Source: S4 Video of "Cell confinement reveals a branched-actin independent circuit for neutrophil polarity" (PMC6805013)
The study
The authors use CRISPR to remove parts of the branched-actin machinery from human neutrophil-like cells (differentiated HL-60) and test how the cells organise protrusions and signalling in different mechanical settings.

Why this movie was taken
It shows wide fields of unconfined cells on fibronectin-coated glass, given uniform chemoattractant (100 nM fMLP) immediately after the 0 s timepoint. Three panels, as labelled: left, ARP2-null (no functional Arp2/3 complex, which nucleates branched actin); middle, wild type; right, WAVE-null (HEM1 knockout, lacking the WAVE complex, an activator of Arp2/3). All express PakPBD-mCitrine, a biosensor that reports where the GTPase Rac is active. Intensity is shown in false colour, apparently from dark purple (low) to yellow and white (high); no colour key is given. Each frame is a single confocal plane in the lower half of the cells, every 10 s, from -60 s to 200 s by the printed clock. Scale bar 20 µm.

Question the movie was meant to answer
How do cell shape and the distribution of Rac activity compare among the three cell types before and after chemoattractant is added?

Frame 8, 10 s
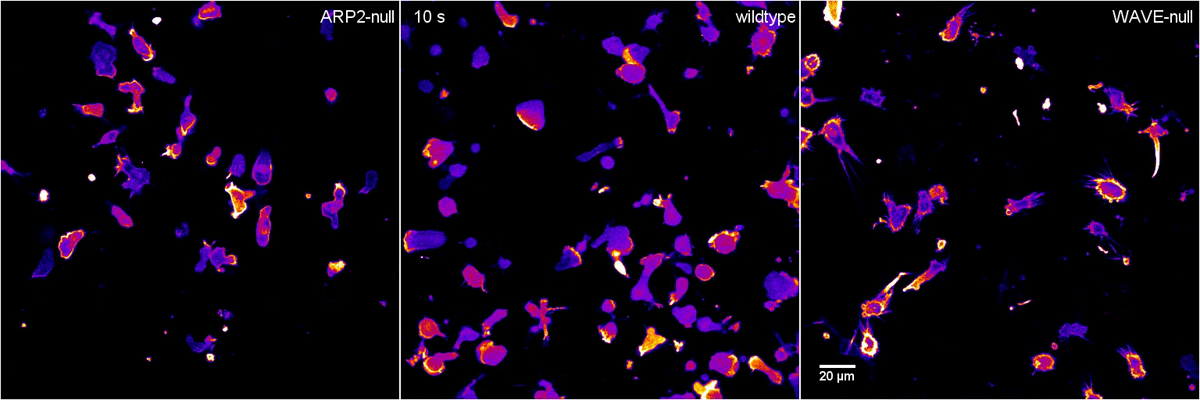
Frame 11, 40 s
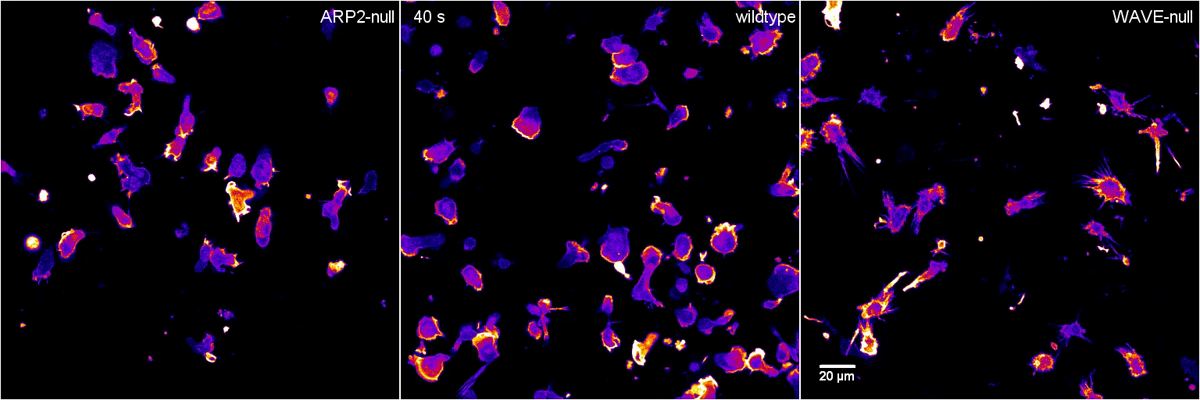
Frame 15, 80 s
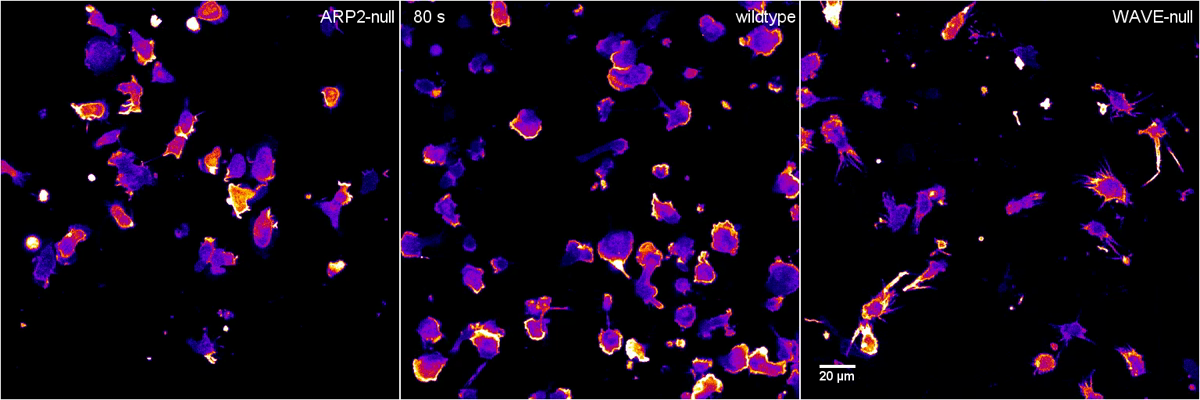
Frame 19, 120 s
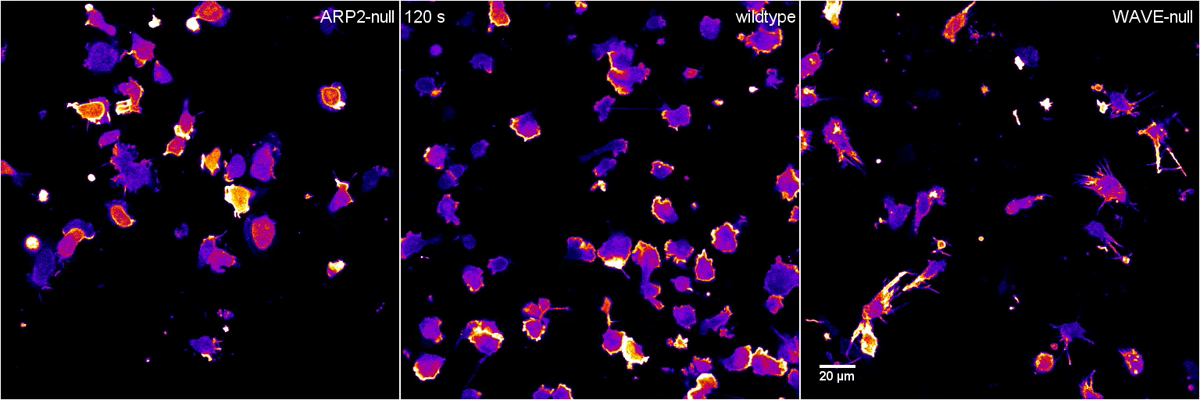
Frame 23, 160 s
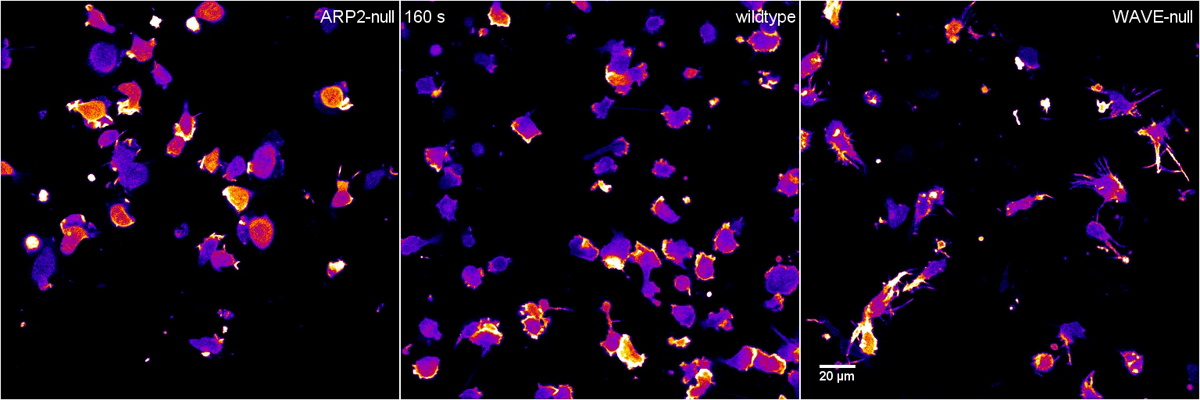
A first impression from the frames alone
ARP2-null skirts and WAVE-null spikes imply a function of WAVE beyond activating Arp2/3. Seen: under the same nominal stimulus, ARP2-null cells form wide skirts with Rac patches, whereas WAVE-null cells keep spikes and processes without broad sheets, even while their edges are Rac-active. If WAVE acted only through Arp2/3, these should match more closely. Inference: WAVE may organise linear actin or elongation factors into broad arrays, or remaining Arp2/3 activated by WASP-family proteins may feed the spikes. Differences between cell lines or differentiation are possible.

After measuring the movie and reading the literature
Losing WAVE and losing ARP2 look different
In one field per line of neutrophil-like cells, long thin fingers were common without the WAVE complex (8 of 16 cells) and rare without ARP2 (1 of 22), while broad new sheets tended to be commoner without ARP2 (13 of 22 against 5 of 16, not significant); the source paper notes the finger difference and a 2021 paper from the same laboratory reports both.

The decisive genetic tests (WAVE/ARP2 double null, HEM1 rescue, Arp2/3 inhibition in WAVE-null cells) cannot be run on this movie, and one test I could run did not reach significance. Broad new area after fMLP appears in 13 of 22 ARP2-null cells and 5 of 16 WAVE-null cells (p=0.11; 0.09 and 0.31 at other thresholds), and in 17 of 29 wild-type cells. The rule also scores 5 of 19 ARP2-null cells before stimulus, so it partly measures movement. By unblinded eye, clear skirts are in about 7 of 22 ARP2-null cells and no WAVE-null cell. 'Whole population' is therefore too wide.

The finger difference is firmer: 1 of 22 ARP2-null against 8 of 16 WAVE-null cells (p=0.002; 0.03 and 0.008 at other thresholds). Thin processes make up 18-22% of the WAVE-null footprint and 7-11% of the ARP2-null one. But WAVE-null fingers precede chemoattractant (5 of 14), so this is largely a standing difference between lines. Area growth favours ARP2-null (1.65 against 1.06, p=0.004) but loses significance in two of three re-runs. The two skirts profiled are not blur.

WAVE-null fingers recur in S2, S3, S5 and weakly confined S6, and vanish under strong confinement. The one ARP2-null cell in S3 lacks long fingers but does not show a smooth skirt; S4 Fig B shows a broad ARP2-null front.

Seen: shape and Rac-sensor signal in one plane. Untested: whether WAVE builds the skirts, and any role of linear actin. The reader's premise that the nulls should match is weak, because WAVE-null cells retain Arp2/3 that other activators might use (inference).

The source paper cites this movie for ARP2-null cells lacking elongated fingers, suggests fingers depend on Arp2/3, raises Arp2/3-independent WAVE roles, and concludes that Rac polarity works mainly through branched actin. Figs 1 and 4 show WAVE-null fingers but no ARP2-null cells.

The nearest paper, PMC8185649, from the same laboratory, reports sheets in ARP2-null but not WAVE-null dHL-60 cells, WAVE at their edges, similar sheets in Arpc2-null macrophages, and WAVE roles beyond Arp2/3 activation. That is the proposed finding and interpretation.

Verdict: partly confirmed here, already known in print. What remains, that skirts may extend before strong Rac signal, rests on a few cells in one field.

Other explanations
1. Residual Arp2/3, driven by another WASP-family activator, builds the WAVE-null fingers. For: the source paper suggests the fingers may depend on Arp2/3. Against: does not by itself explain sheets without Arp2/3. About 50% that it contributes; compatible with the best explanation. Untested.
2. ARP2-null skirts are blebs or passive spreading. For: some are smooth, round and at first dim; Arp2/3 loss causes blebbing in T cells (abstract only). Against: growth over a minute or more; WAVE at sheet edges in the 2021 paper. About 25% for some cells; not separable here without an actin marker.
3. Clone, density, expression or adhesion differences. For: one field per line; pre-stimulus difference. Against: recurs in S3 and S4 Fig and in the later paper, though with related lines. About 15%.
4. Focus or blur: plateau profiles argue against it in the two skirts sampled. Under 5%.

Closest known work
PMC8185649 (passages opened; same laboratory, 2021): same WAVE-null versus ARP2-null dHL-60 comparison after fMLP; 'sheet-like protrusions are still observed in ARP2-null, but not WAVE complex-null, cells', so WAVE 'has additional roles in cell morphogenesis beyond Arp2/3 complex activation'. Same finding and same interpretation. Differs: TIRF-SIM of IRSp53 and Hem1 rather than a confocal Rac sensor; protrusion width and speed measured; macrophages added. What is left as new here: at most the timing of the skirts relative to Rac signal, which is weak.
PMC6805013 (source; opened): absence of fingers in ARP2-null.
PMC7882613 (passages opened): Arp3-depleted fibroblasts spread more but with many filopodia; opposite protrusion type, different cell.
PMC9511706 (abstract; keyword search of text gave no match): WRC-independent, Arp2/3-dependent lamellipodia-like structures in B16-F1.
PMC5800805 (abstract only): Dictyostelium SCAR/WASP double mutants make formin filopods.
PMC7028084 (abstract only): Arp3 loss gives blebs in T cells.

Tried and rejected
Automatic sheet count as a decisive test: ARP2-null 13/22 vs WAVE-null 5/16, p=0.11, and wild-type and pre-stimulus cells also score, so not decisive. Per-cell area growth: depends on threshold and time window. Solidity: not significant per cell, too affected by touching cells per panel. Blur as cause of skirts: rejected for the two skirts sampled (sphere coordinates in a check missed the object and were corrected). Spikes as purely an fMLP response: rejected, 5/14 WAVE-null cells have them before.

